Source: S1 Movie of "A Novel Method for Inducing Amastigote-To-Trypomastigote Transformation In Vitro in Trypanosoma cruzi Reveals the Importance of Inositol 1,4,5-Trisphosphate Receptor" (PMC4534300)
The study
In mammals, T. cruzi alternates between amastigotes, which replicate inside host cells and do not swim, and trypomastigotes, the non-dividing, flagellated infective form. The authors place amastigotes outside host cells in different culture media, follow their form over several days, and test the role of a parasite intracellular calcium channel.

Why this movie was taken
It belongs to the first test of one medium, 80% RPMI-1640 plus 20% Grace's Insect Medium, already used for a different transformation, in the insect stage. Amastigotes (Tulahuen strain, apparently unmodified), obtained by treating tissue-culture trypomastigotes with acidic medium, were put in it at 1 × 10^6 cells/mL, at 26°C, without host cells, and filmed after 4 days. Single panel, live parasites, transmitted light on an inverted microscope with a 60x objective; no fluorescent marker, so colours carry no label. No clock or scale bar; frame interval and real duration are not stated.

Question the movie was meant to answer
After 4 days in this medium, what shapes do the parasites have, do any bear a flagellum, and which, if any, move?

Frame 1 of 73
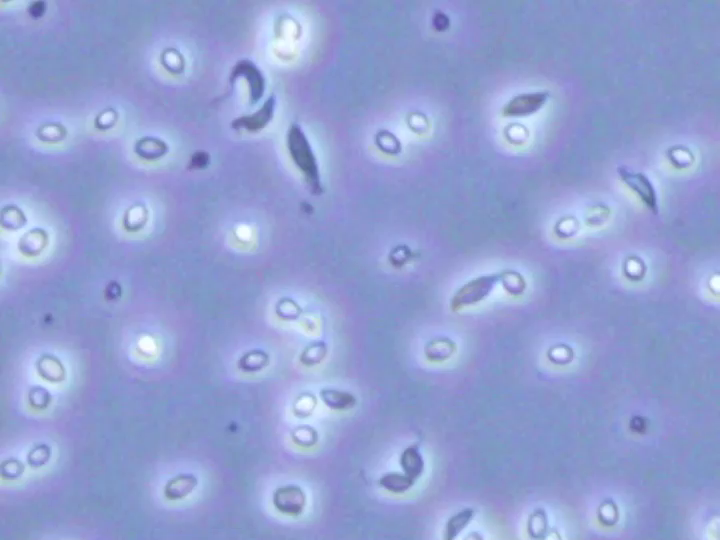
Trypanosoma cruzi builds its different stages from the same parts: a corset of microtubules under the membrane that sets cell shape, a single flagellum rooted in a pocket beside the kinetoplast (the mitochondrial DNA), and a nucleus. In amastigotes the corset is short and rounded and the flagellum barely leaves its pocket. In other work that short flagellum still beats, at about 0.7 times a second, even in isolated cells (PMC10128032), but it does not make the cell swim. Becoming a trypomastigote or an insect-type epimastigote means lengthening both flagellum and body, and the beating flagellum then pulls the cell along. Normally the host cell or insect gut cues these changes; here medium and 26°C must do so alone.

After four days the population is mixed. Most parasites are still small, round to oval and phase-bright at the centre, as expected of amastigotes. A minority are phase-dark and drawn out into leaves, spindles or crescents. The strongly curved cell and both members of one touching pair carry a thin thread that is probably a flagellum. The slender cells have probably remodelled from amastigotes, though trypomastigotes that never rounded up in acid could look similar. Kinetoplast position, which separates trypomastigotes from epimastigotes, is not resolved. Touching pairs may be dividing or merely adjacent. Motility cannot be judged from one frame.

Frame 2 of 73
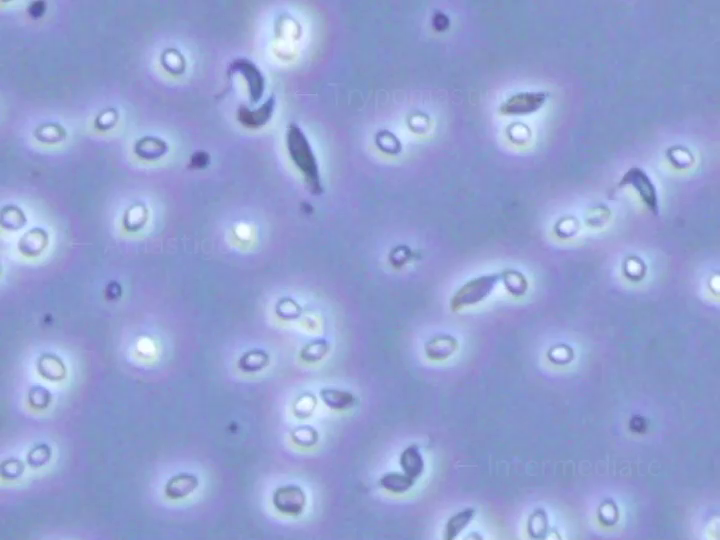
The slender parasites are actively bending while the bodies of the round ones stay put, so the difference in form is also a difference in motility. Between these two frames the dark crescent beside the strongly curved cell swings its free end in and curls into a tighter arc. Near the pair of round cells, another slender parasite opens from a folded outline into a hook with a thin end reaching out. Both stay in place, so this is flexing rather than swimming. Brownian jostling would shift a cell without reshaping it, so the force is probably dynein sliding microtubules in a flagellum attached along the body, which bends the elastic corset with each beat.

The touching pair also moves, but only at its threads: both stood upright and now lie over to the side, one of them curled, while the plump bodies hold still. These are probably short working flagella on cells whose bodies have not lengthened.

Most round cells shift barely at all, and the large spindle also holds still, so elongation alone does not guarantee movement at this instant. The authors' labels, fading in, call the curved cells trypomastigotes, the round ones amastigotes and the touching pair intermediate; the label does not tell remodelling from division for that pair.

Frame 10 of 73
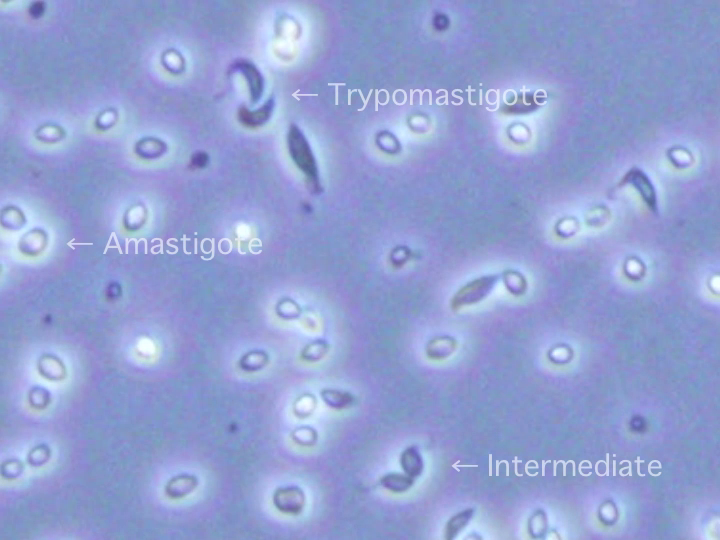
No parasite changes shape or position over this interval, and that says nothing about their physiology. The curved trypomastigotes that were flexing hold exactly one pose, and so do the round cells and the intermediates' threads, all of which would drift or beat if the recording were running. The movie is probably held still here while the labels appear, so these frames cannot be used to judge motility.

The held view does sharpen the form of the labelled intermediates. Both cells of the pair are phase-dark and shorter and plumper than the trypomastigotes, and each bears a thin thread at its outer end, so flagellum growth may be running ahead of body lengthening. Inside host cells, forms with a lengthened flagellum but a still leaf-shaped body do precede trypomastigotes, but trypomastigotes turning into amastigotes also pass through a rounded form that keeps a long flagellum (PMC11510640), so direction cannot be read from shape. Division is possible too: dividing T. cruzi epimastigotes stay joined last at their posterior ends (PMC10656021), which would leave the flagella pointing apart as here.

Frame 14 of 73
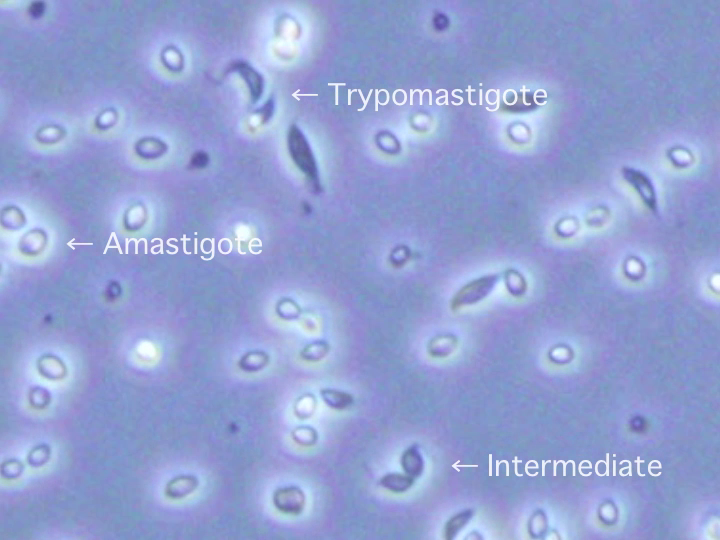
The slender parasites are flexing again after the held view, which supports the earlier reading that the pause belonged to the movie and not to the flagella. All the change comes in the last step. The labelled trypomastigote partly unbends, and the thin flagellum at its upper end now sweeps outward and turns up at its tip instead of curling down beside the body. Body and free flagellum curve in opposite senses, a first hint that bends pass along the axoneme as waves. The crescent below it straightens at one end while the other turns phase-bright, probably because it tilts out of the focal plane, so the bending is three-dimensional. The hooked parasite near the round pair folds back into a compact spindle.

None of the three travels. They may be stuck to the glass or to each other, or their beats may cancel out; one step cannot separate these.

The intermediates' threads move as well: the lower cell's, low a moment ago, is raised, and the upper cell's is no longer resolved, while both bodies hold still. This is a second change, in keeping with beating flagella. Round amastigotes only jostle slightly, and the large spindle still does not bend.

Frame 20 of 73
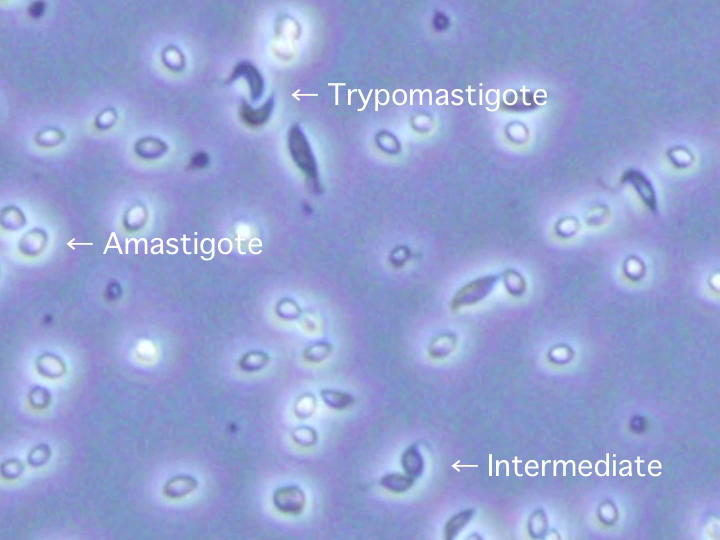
The trypomastigotes are bending back and forth, which points to repeated flagellar beating rather than a slow, one-way change of shape. All the change comes in the final step. The labelled trypomastigote bends its front down more tightly, with its flagellum now short and faint beyond it, and the crescent below it closes into a deep cup that is phase-dark along its whole length. The recovery of its bright end supports the earlier reading that this end had tilted out of focus. Near the round pair, the folded parasite opens again into a hook. Its thin flagellum first continues the hook and then curves up the other way, so this cell too carries opposite bends at once, as a wave would produce. None of the three leaves its place.

Mobile and immobile parasites alike freeze and then jump, so the movie probably repeats sparse images; the earlier pause need not have come from the labels. In livestock trypanosomes flagella beat roughly 6 to 29 times a second (PMC4752354), so these snapshots cannot give beat frequency or wave direction.

The intermediates' threads swing again, the lower one outward and down, the upper one arched to the side, over bodies that do not move. The large spindle and the round amastigotes show no clear bending.

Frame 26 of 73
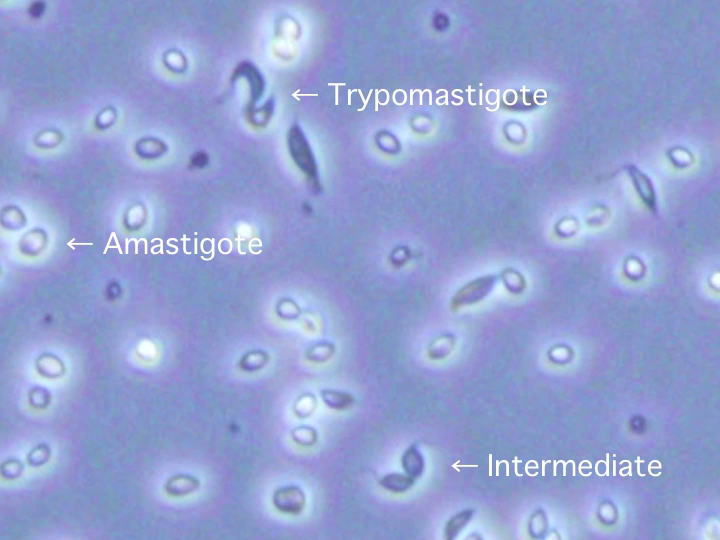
The trypomastigotes keep bending without travelling, and the motion is greatest at the flagellum-bearing end. Near the round pair, the hooked parasite straightens its body and its thin flagellum swings outward, while the opposite, pointed end stays almost fixed. That fits either a cell stuck by its rear or a beat that simply moves the free end most; in other trypanosomes, forward-swimming waves are known to start at the flagellar tip (PMC4752354).

The labelled trypomastigote stays arched, but its flagellum now trails farther from the body. The crescent below narrows into a compact loop with a bright centre, so it has either folded on itself or tipped partly on end, where phase contrast alone would brighten it.

The intermediates show flagellar motion without body bending: the lower cell's thread has swung from low to an upward arch with a curved outline, and the upper cell's reaches sideways. A thread that changes curvature as well as angle is more likely to be beating than swaying.

All this appears in one step after an unchanged stretch, so the sequence within the beat is missing. The large spindle holds its shape and the amastigotes only shift slightly.

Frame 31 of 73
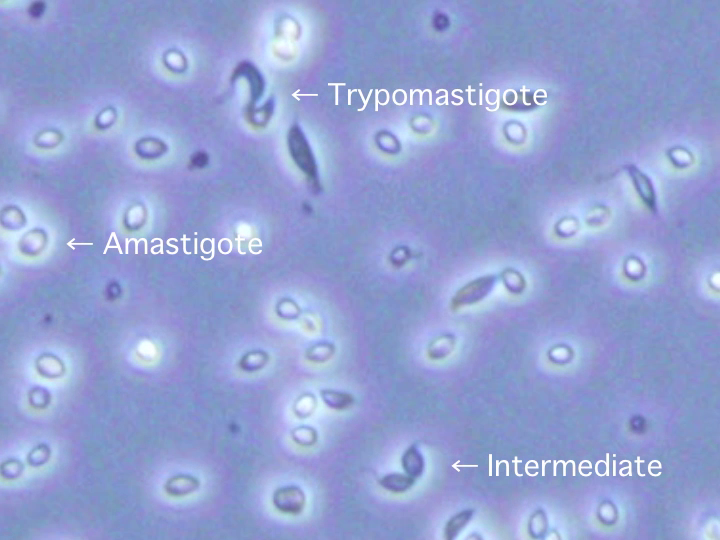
No parasite changes form or place over this interval. The trypomastigotes' flagella and even the amastigotes that shift whenever the image changes hold one pose, so this is most simply the same image repeated and tells us nothing about whether beating paused.

The still view does show one small, rounded, phase-dark parasite, midway between the labelled amastigote and the straightened parasite near the round pair, with a short thread projecting from one side. If that thread is a flagellum, this cell has probably begun extending it beyond the pocket before its body lengthens, as suggested for the intermediates. Adhering debris, or a dying cell that has rounded up while keeping its flagellum, could look the same, and without movement of the thread these cannot be told apart.

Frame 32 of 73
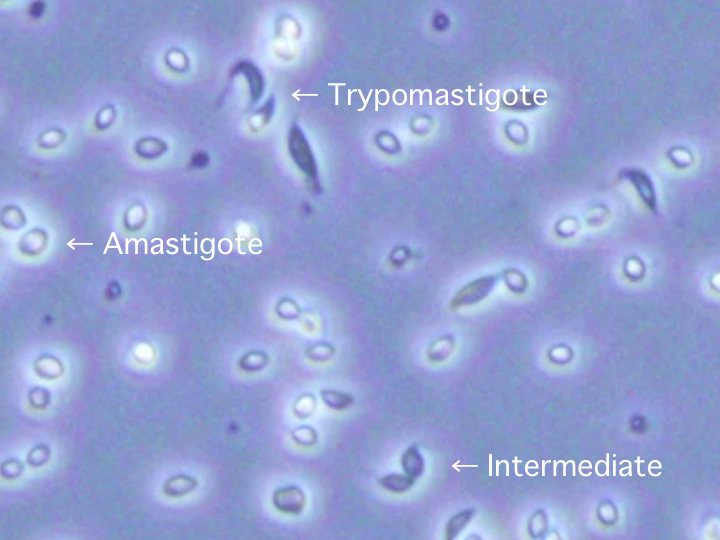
The trypomastigotes are bending again, and the parasite near the round pair now gives the clearest view of where the force acts. Its flagellum-bearing half swings from nearly straight into a hook, while its pointed rear stays in place as it did in the previous bend. A second stroke about the same end makes attachment there more likely, though a beat that mainly moves the front is still possible.

The labelled trypomastigote keeps its arch but its flagellum trails farther out. The crescent below opens from its compact loop into a slimmer body with one bright end, so the loop was a passing posture rather than a lasting rounding-up.

Some amastigotes shift or turn by a fraction of their length, not all in the same direction, while neighbours do not move at all. That suits Brownian jostling of loosely settled cells among firmly stuck ones better than a shared drift. Their short flagella, known to beat in other work (PMC10128032), could also nudge them, but are not seen here.

The intermediates' threads lose the curves they had and become faint, probably by leaving focus. The thread on the small rounded parasite shows no clear movement, so whether it is a flagellum stays open, and the large spindle does not bend.

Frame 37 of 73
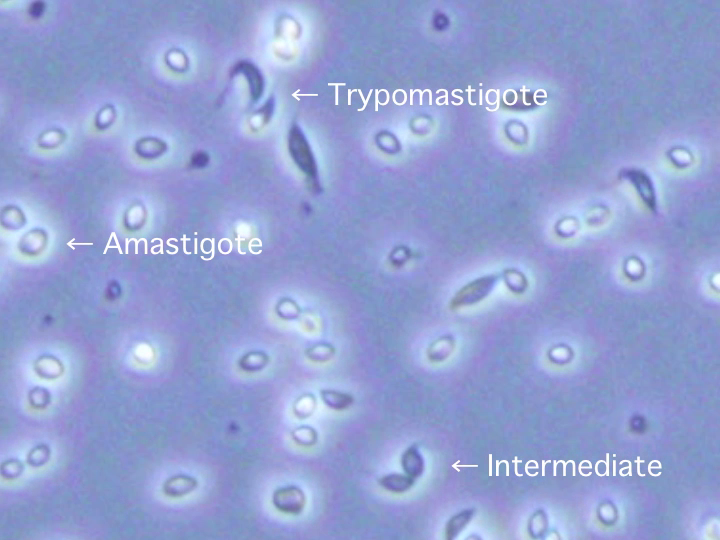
No parasite changes form or position over this interval. The flexing trypomastigotes and even the amastigotes that shift whenever the image changes hold the same pose, so this is most simply a repeated image and says nothing about whether the flagella paused.

The still view does show how unevenly the population responds. Near the centre of the field, a slender, phase-dark spindle tapers to a point against an oval, bright-centred cell that looks like an amastigote. The two sit in the same medium at the same temperature, so the external cue alone does not set the pace. Cells probably differ in when they respond, perhaps through their cell-cycle state or how fully the acid step converted them; some may not respond at all. The pair could also be unequal partners in a division, but contact alone cannot show that, and no flagellum is resolved where they touch.

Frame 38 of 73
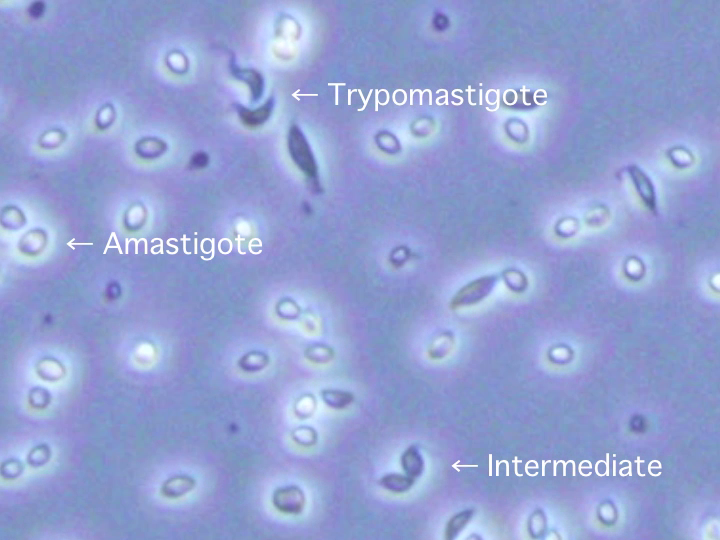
The labelled trypomastigote now carries two strong opposite bends at once, the best sign so far that its flagellum forms waves. Its single arch, with the flagellum trailing down beside the body, has become an S: the body curves one way and the flagellum sweeps the other, away from the cell. Dynein pulling on opposite sides of the axoneme at different points along its length would produce this, although one snapshot gives neither direction nor speed.

Its rear stays close to the crescent, which reopens into a deep, wholly dark cup much like its earlier posture. Near the round pair, the hooked parasite straightens about its pointed rear once more, so attachment there looks more likely. Tethering could explain why repeated bending produces no travel.

The intermediates' threads remain too faint to follow closely, with the lower one probably turned up. The large spindle and small threaded cell show no clear bending, and most amastigotes barely shift.

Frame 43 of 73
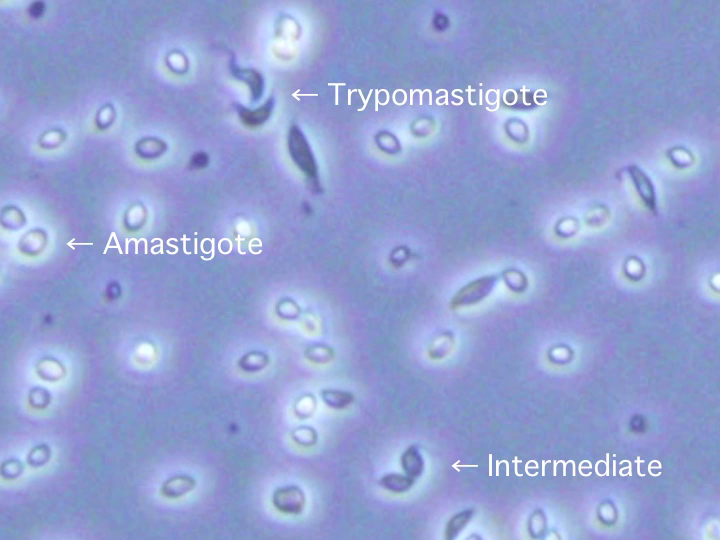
No parasite changes shape or place over this interval. The trypomastigote keeps its S, the crescent its cup, and even the amastigotes that shift whenever the image changes hold still, so this is again most simply a repeated image and says nothing about whether beating paused.

The held pose does add detail to the straightened parasite near the round pair. Its body is nearly straight, yet the thin thread at its front end is sharply bent back to one side, so the curvature now lies almost wholly in what is probably the free part of the flagellum. In trypanosomes the rest of the flagellum is known to be attached along the body, where the microtubule corset resists bending. The free tip has no such load, so the same dynein force could curve it more tightly. A passing phase of the beat, with the bend still confined to the tip, would look the same.

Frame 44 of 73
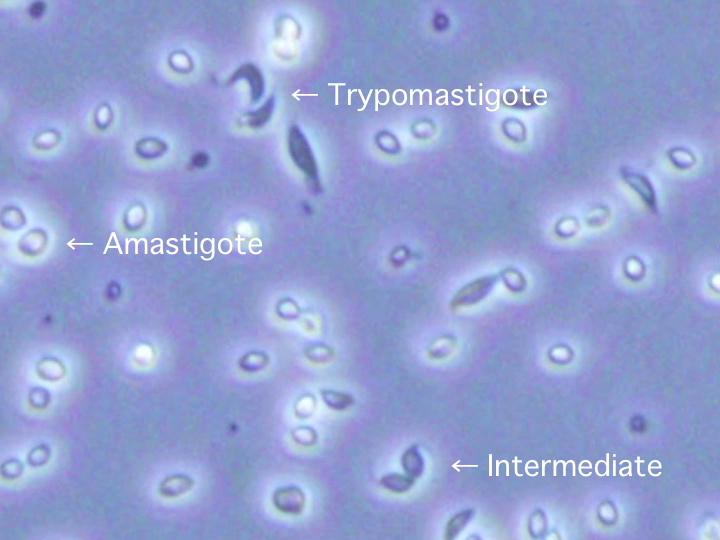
The labelled trypomastigote has redistributed its bends, as a flagellum passing waves along its length would. The S is gone: most of the body now forms one deep arch, and the reverse bend is left only as a faint upturned curl in the thin flagellum beyond it. The bend could have travelled toward the tip, but many beats may separate these images, so direction stays unknown. The crescent below it swings steeper, and its free end turns bright and blurred, probably tilting out of focus again.

Near the round pair, the slender parasite bows, with its front drawn over to one side, while its pointed rear stays put, adding to the case for attachment there.

Two neighbouring amastigotes shift slightly, one of them also turning more upright, while another moves the opposite way and a nearby oval cell stays still. They keep their outlines, so this is most simply passive jostling. The intermediates' threads are still too faint to judge. The large spindle and small threaded cell show no clear bending.

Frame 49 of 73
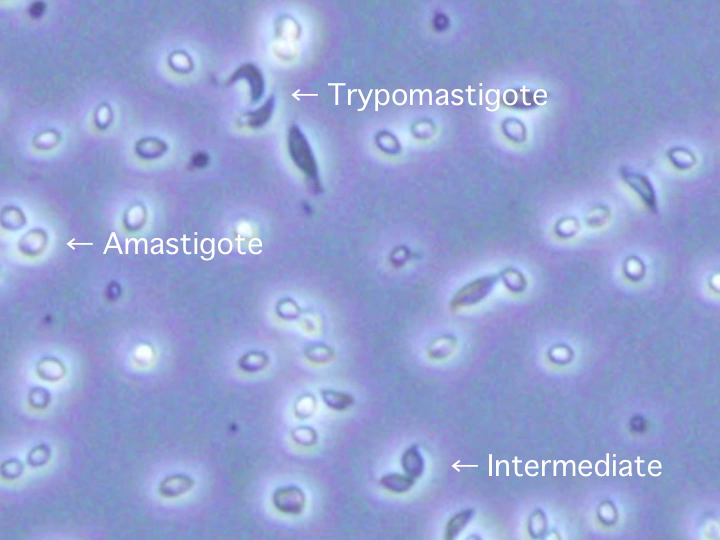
No parasite changes form or position over this interval. The trypomastigote keeps its deep arch and even the amastigotes that shift whenever the image changes hold still, so this is again most simply a repeated image, with no information about beating.

The held view does suggest what the remodelling does to the cell's thickness. Amastigotes keep bright centres, while the trypomastigotes, the large spindle and the labelled intermediates are dark along most of their bodies. In phase contrast, thick rounded cells tend to look bright and thin ones dark, so the elongated cells have probably thinned as the microtubule corset drew a similar volume out into a longer body. The intermediates' darkness would then mean that they have begun to flatten while still short and plump.

Darkness alone does not prove this. Focus and tilt matter, and a damaged cell that has lost cytoplasm also darkens, which could explain the small, dark oval body below the labelled amastigote.

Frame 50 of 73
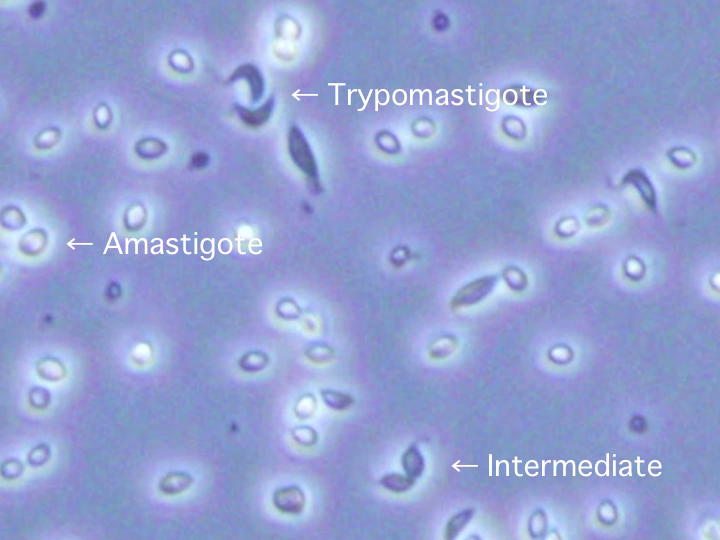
The trypomastigotes are still generating force after four days, and they return to postures they have held before, as an elastic body bent repeatedly by its flagellum should. The crescent below the labelled trypomastigote swings its free end up and opens into a broad cup, dark along its whole length. Its bright end has darkened again, so tilt out of focus explains that brightness better than any lasting change in thickness.

Near the round pair, the slender parasite's front curls over into a tight hook, and its thin flagellum turns back up beyond it, nearly the pose of frame 20, with opposite bends in body and flagellum. Its pointed rear stays in place, again consistent with attachment there. The labelled trypomastigote keeps its deep arch, with little change beyond its faint flagellum.

The upper intermediate's thread is visible again, lying out to the side, while the body holds still. Beside the central spindle, the oval cell tips away and the dark line joining them thins. The same line had thinned in frame 14 and thickened again, so this is more like loose contact than a bridge being cut. The large spindle and small threaded cell do not clearly bend, and a few amastigotes shift or turn slightly.

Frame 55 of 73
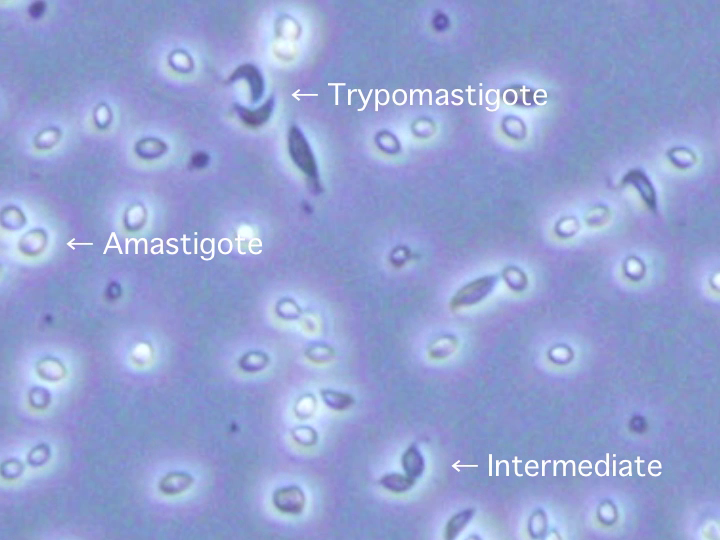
No parasite changes shape or place over this interval. The trypomastigote keeps its arch, the parasite near the round pair its hook, and even the amastigotes that shift whenever the image changes hold still, so this is again most simply a repeated image and says nothing about whether the flagella paused.

The held view does show a possible further step in the remodelling. Beside two stacked amastigotes, left of the labelled intermediates, one small parasite is phase-dark and teardrop-shaped, blunt at one end and drawn to a point at the other. If it came from a round amastigote, its microtubule corset has probably begun to taper at one pole before the whole body lengthened; pointed and leaf-shaped amastigotes are also seen in host cells shortly before trypomastigotes form (PMC11510640). No flagellum is resolved on it, so it neither supports nor contradicts the idea that flagellum growth runs ahead of body lengthening. A slender cell tilted toward the viewer, or one partly rounded up from a trypomastigote, could look the same.

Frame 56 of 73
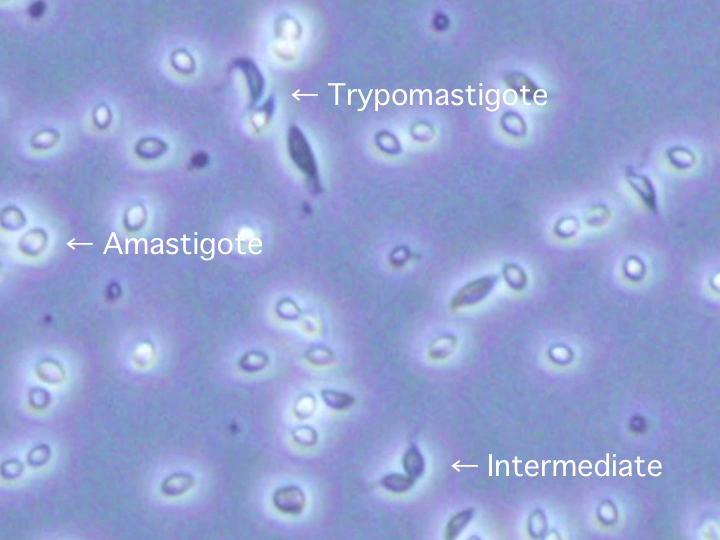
The labelled trypomastigote has released its deep arch: its body is now only gently curved, with the front end lifted away from the crescent below. Either the elastic microtubule corset springs back when dynein pulling eases on one side of the axoneme, or dyneins on the opposite side actively straighten it. One step cannot separate these.

The crescent folds from a broad cup into a compact, steep form with a bright end, a change that has reversed before and so probably reflects tilt again. Near the round pair, the slender parasite opens its hook and throws its flagellum across to the opposite side, toward the neighbouring amastigote, where it is faint, while the pointed rear stays fixed.

Both intermediates' threads also swing while their bodies barely move: the upper one from lying sideways to upright, the lower one downward. Repeated swings of both threads make working flagella on these short cells probable.

A leaf-shaped, dark parasite, partly hidden by the trypomastigote label, turns from nearly level to slanted beside its amastigote neighbour. Its body does not bend, so passive turning is at least as likely as active motility. The large spindle still holds its shape; a few amastigotes merely jostle.

